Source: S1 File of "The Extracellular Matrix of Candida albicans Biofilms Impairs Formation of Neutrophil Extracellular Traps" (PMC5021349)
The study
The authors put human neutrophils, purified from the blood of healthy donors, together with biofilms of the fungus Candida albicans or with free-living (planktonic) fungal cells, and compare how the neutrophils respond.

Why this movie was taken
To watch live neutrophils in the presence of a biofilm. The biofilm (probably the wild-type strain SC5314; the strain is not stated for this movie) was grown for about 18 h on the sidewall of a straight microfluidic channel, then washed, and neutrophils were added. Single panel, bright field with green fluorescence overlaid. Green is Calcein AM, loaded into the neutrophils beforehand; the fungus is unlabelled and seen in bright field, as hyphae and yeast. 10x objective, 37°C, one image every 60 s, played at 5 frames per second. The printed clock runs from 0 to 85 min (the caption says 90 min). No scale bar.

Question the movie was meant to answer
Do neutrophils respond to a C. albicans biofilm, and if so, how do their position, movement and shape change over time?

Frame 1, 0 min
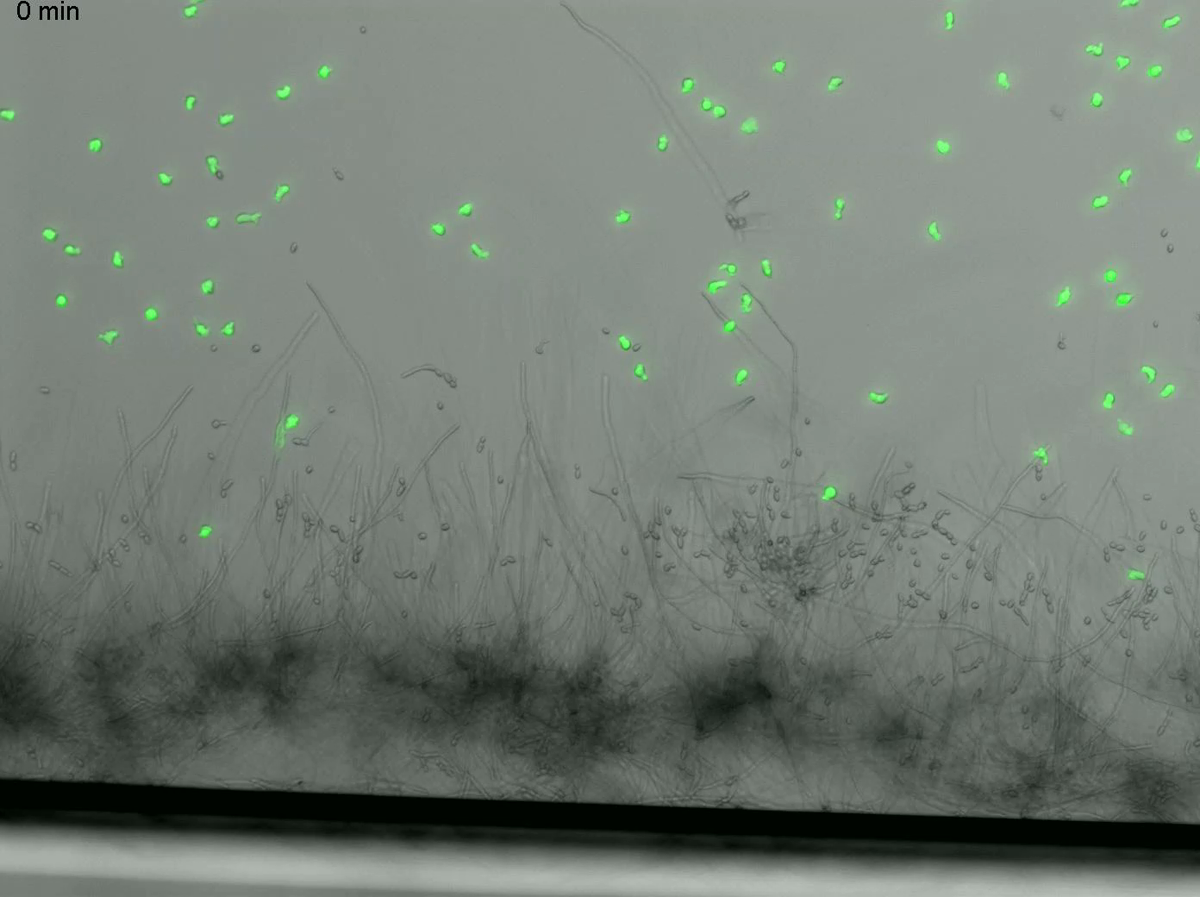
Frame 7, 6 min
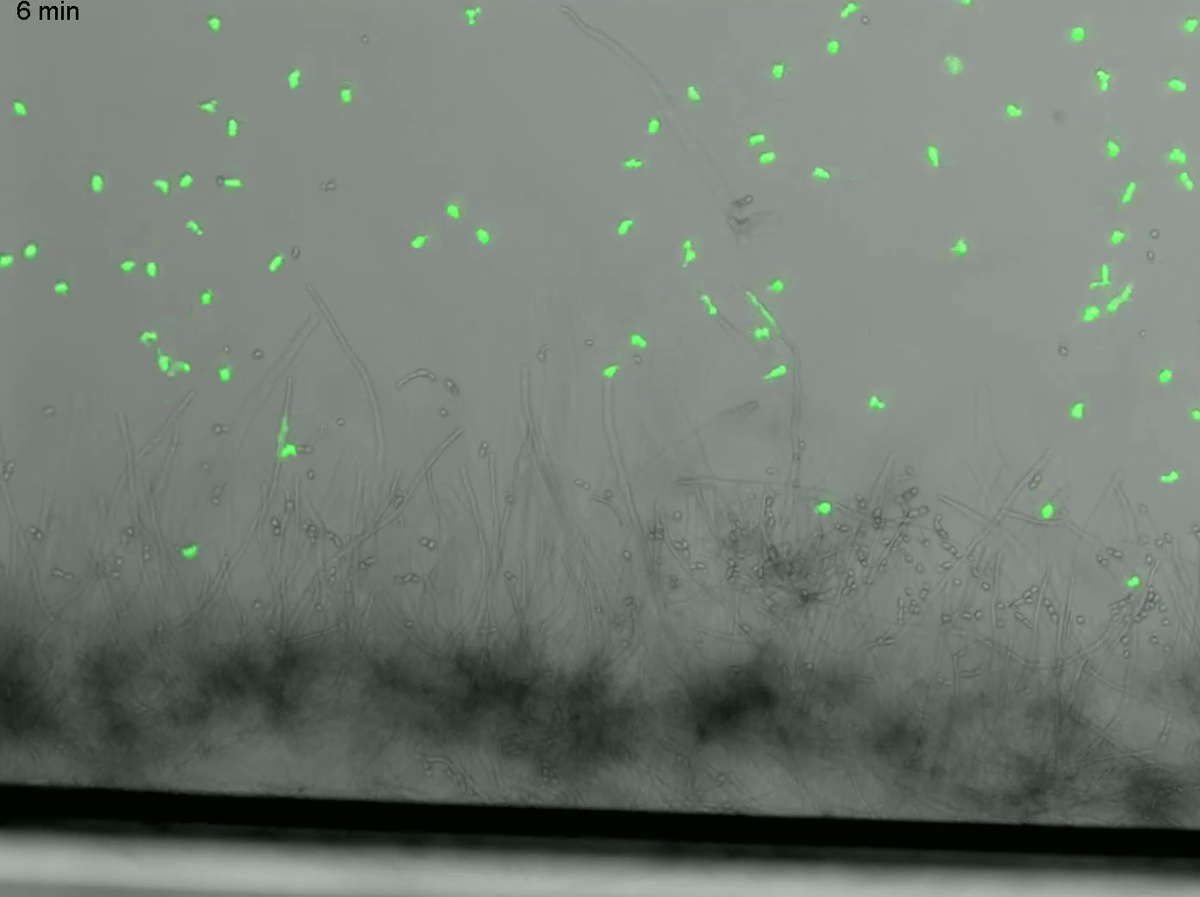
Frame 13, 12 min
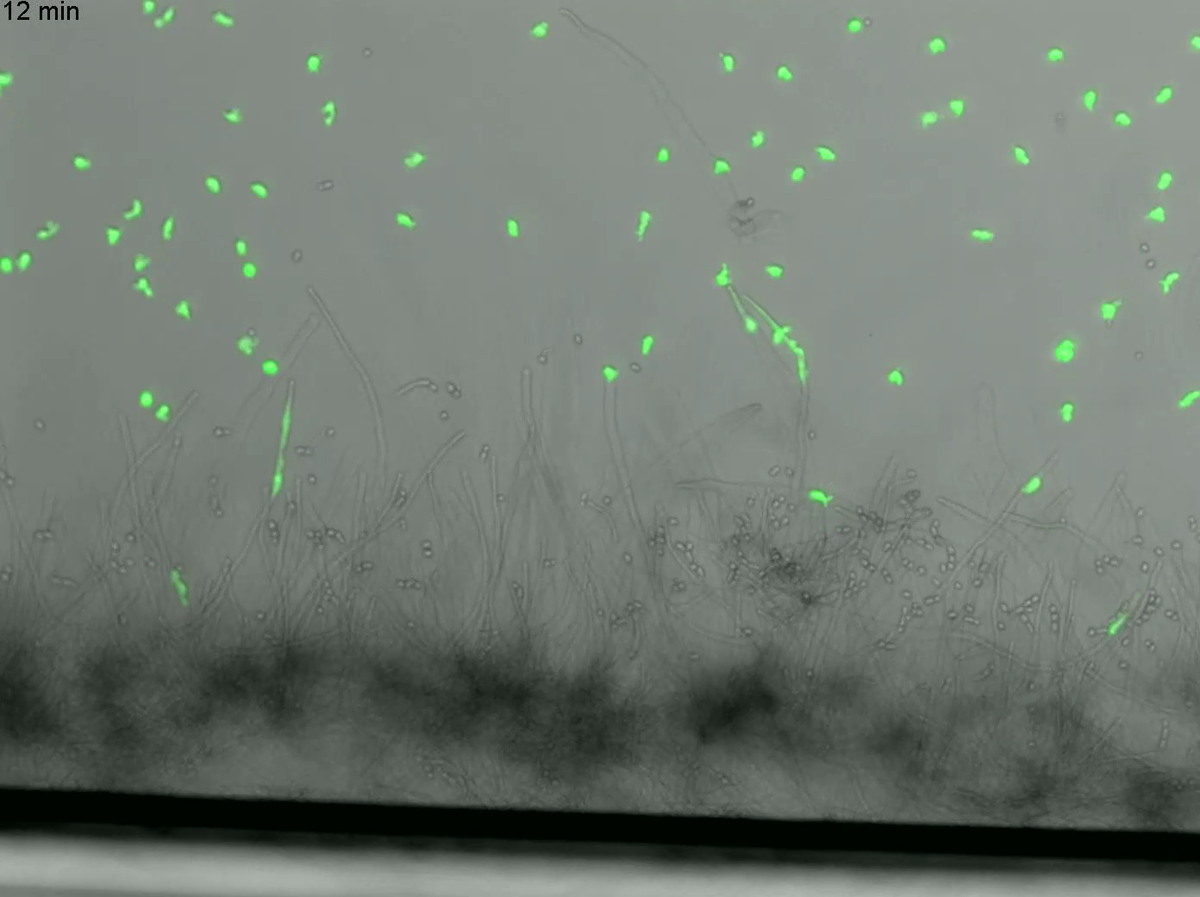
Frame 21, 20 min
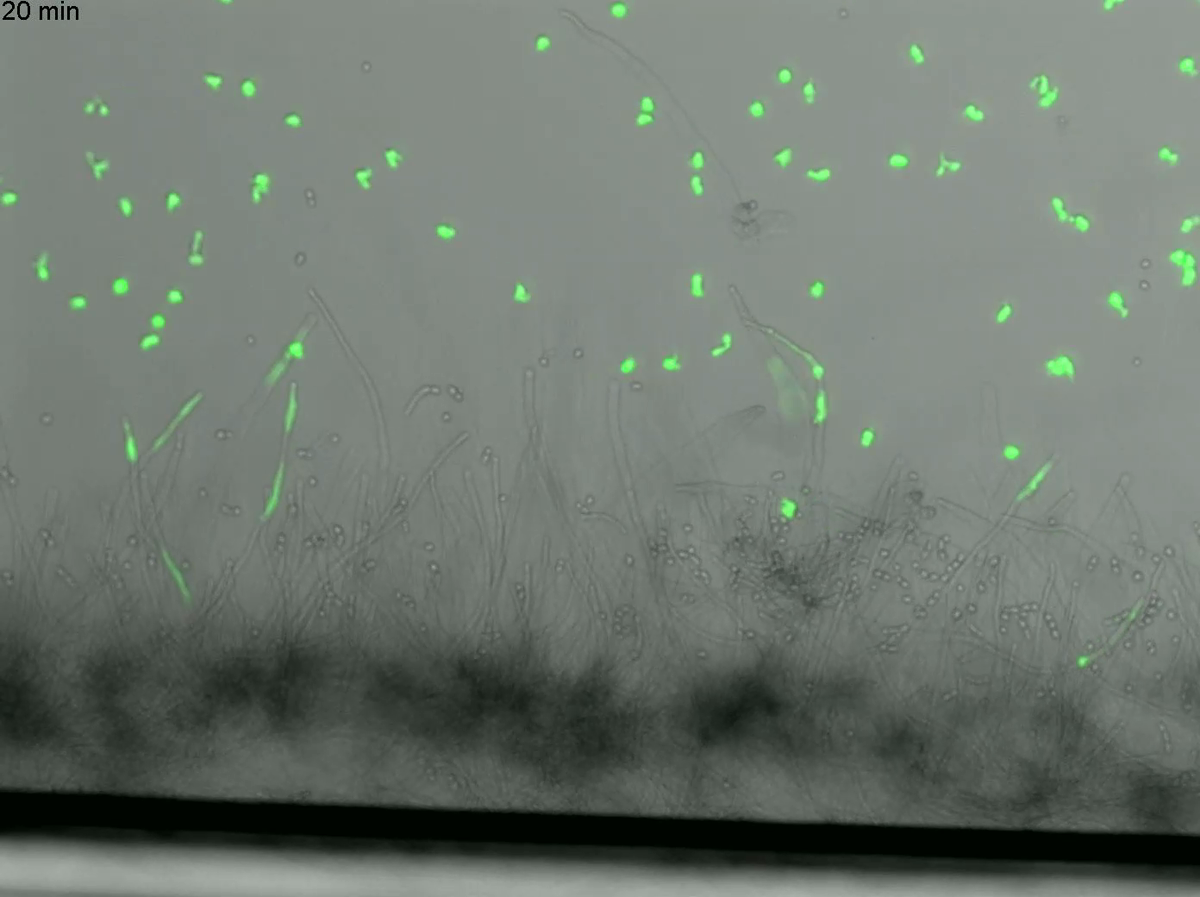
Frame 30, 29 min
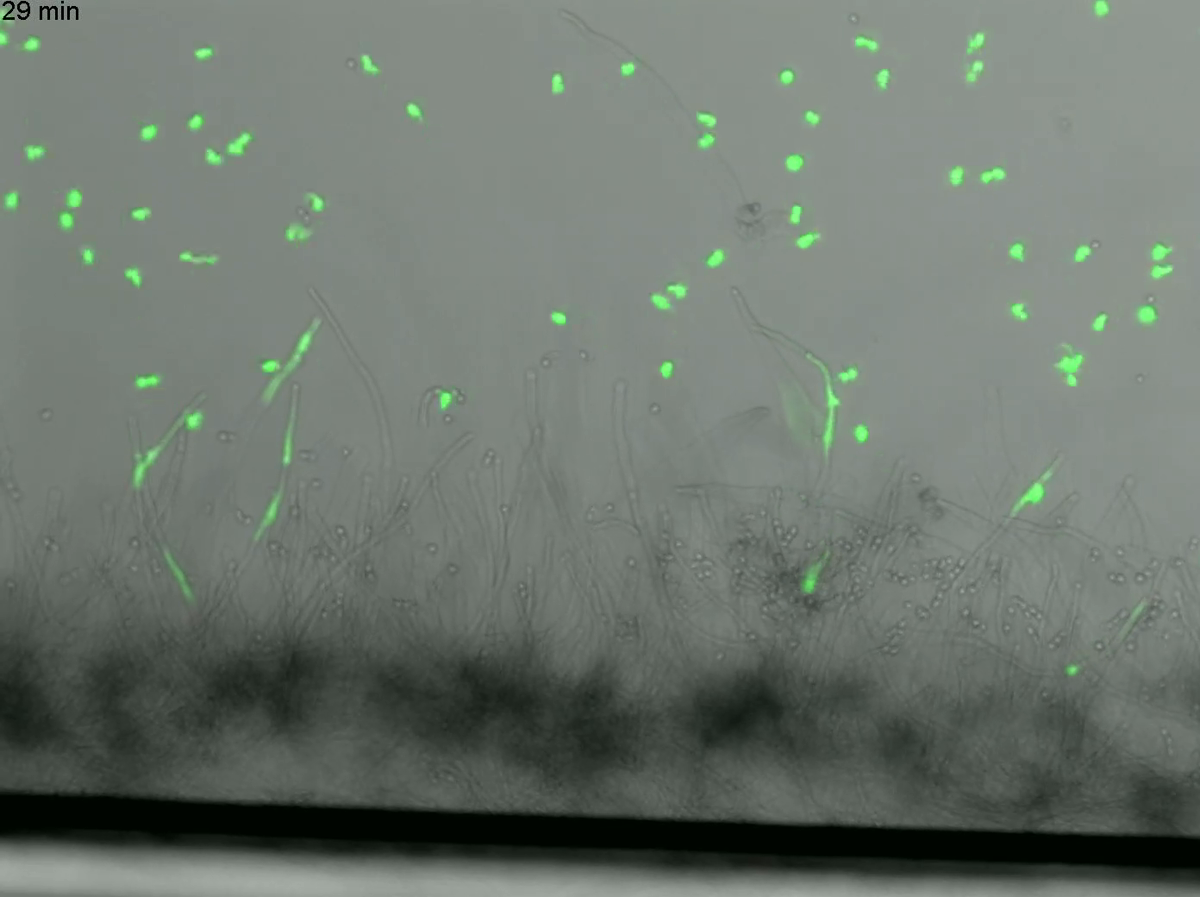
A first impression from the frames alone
Neutrophils appear to pull hyphae together: a straight tip swings sideways and the bent hypha's tip is drawn baseward until it rests on its neighbour. Seen: between 7 and 8 min, just after a cell attaches, the straight filament's tip swings by about a body length. From 13 to 19 min the other tip moves baseward by about a body length or more while the straight tip barely moves. Established: hyphae grow at the tip and cannot retract, and macrophages fold C. albicans hyphae through integrin and actomyosin (PMC8053999). Inference: traction by attached neutrophils moves the filaments and may gather neighbours into a bundle. Residual flow is less likely because the field drifts much less.

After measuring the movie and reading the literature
Gripped by neutrophils, some fungal filaments move
In one movie, two neighbouring long Candida filaments swung or bent by one to two cell widths shortly after human neutrophils wrapped onto them, while untouched filaments hardly moved; but about half of the attachments looked at moved nothing, and the cells were not seen to bundle filaments.

Two long hyphae reach from the yeast-rich tangle far into the lumen. For the first seven minutes both stand still while neutrophils crawl past. A neutrophil wraps the outer part of the bent hypha, and nothing moves. Another seizes the tip of the straight one, and between 7 and 8 min that tip rotates 25 px, more than a cell width, without a change in length. It holds there for over 20 min, even after the cell slides away. At about 10 min a second cell wraps the kink of the bent hypha. Its shaft, still until then, shifts steadily by 25-30 px, and its tip drops by a similar amount. When a new cell takes the straight tip at about 33-34 min, it jumps again by about 15 px.

Untouched hyphae behave differently. The largest of 361 one-minute steps was 2.2 px. A hypha reaching equally far into the lumen moved 1 px over the same minutes. Background features had zero median movement during the first swing. Flow, stage drift and growth therefore fail as explanations.

The count tempers the claim. Of 11 attachments examined, 6 were followed by a shift above 5 px and 5 were not. Only 3 shifts were large, all on this one pair; the other three, 6-10 px, are close to the slow drift of untouched tips over longer times. Tip positions were read by eye without blinding. S3 does not cleanly repeat the effect, and there an untouched hypha drifts slowly by 54 px in 96 min; S2 cannot test it.

What is seen is displacement that follows attachment. The cause is inferred from timing and controls: attached cells load some hyphae mechanically. Whether they contract, drag while crawling, or release a pinned filament is untested, because no inhibitor was used. Bundling is not supported: the bent shaft moves away from its neighbour, contact is not shown, and when one filament swings again the other hardly follows.

The source passages read describe adhesion, elongation and migration along hyphae, and cells stretched over several hyphae, but not movement of the hyphae; Fig 2A crops this pair out. The nearest known paper, PMC8053999, shows macrophages folding hyphae with actomyosin. What remains new is the neutrophil acting on an anchored external hypha, seen well in one pair. Scoring many attachments blind, with and without blebbistatin or CR3 block, would settle it.

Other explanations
(a) A pinned or sprung filament released by the cell: about 30% for the first swing, which takes one frame and holds without recoil after the cell leaves; it fits the gradual shift of the bent shaft poorly. (b) Passive drag by crawling cells without contraction: about 30%; inseparable without inhibitors. (c) Residual flow or stage jump: <3%; background and neighbours still. (d) Growth or tropism: <3%; length conserved, 25 px in one minute. (e) Focus or out-of-plane tilt read as lateral motion: about 5% as main cause; some tilt is likely. (f) Chance coincidence with spontaneous movement: <5% for the large shifts, since no untouched step exceeded 2.2 px in 361, but not excluded for the 6-10 px shifts.

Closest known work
Nearest: PMC8053999 (opened by keyword): macrophages fold C. albicans hyphae; actin-myosin needed, Dectin-1, beta2-integrin and motility promote it. Same: phagocyte force bends hyphae. Differs: macrophages and internalized hyphae; the passages read show no neutrophil data, though the authors call folding general to phagocytes. Left as new: neutrophils, anchored external biofilm hyphae, whole-filament rotation. PMC5021349 (source, opened): same cells and hyphae, no displacement mentioned in the passages read. PMC12256248 (opened): neutrophil swarming on hyphae; no match for bend, pull, fold, mechanical, displac, drag or moved. PMC5261818 (opened): neutrophils induce Aspergillus branching; no bending in the passages found. PMC10581180 and PMC5897098 (search abstracts only): hyphal folding in macrophage-type phagosomes; actin cuff on partly engulfed hyphae.

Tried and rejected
Tip tracking on cell-covered tips failed (matches 0.1-0.5); replaced by reading gridded images plus shaft tracking and kymographs. One untouched tip (near 610,375) also failed to track; its shaft was tracked instead and drifts only 6 px in 25 frames. A patch at (700,340) tested in a check lost its target (match down to 0.03) and is not used. Flow, stage drift, focus and growth were tested and rejected as main causes. Bundling was tested by whether one filament drags the other: it does not. S3 was tried as a replicate and is ambiguous. Weakly matched untouched steps were excluded, which could hide rare sudden moves. Frames after 47 (refocus, about 40 px drift) were used only to show the crossing.

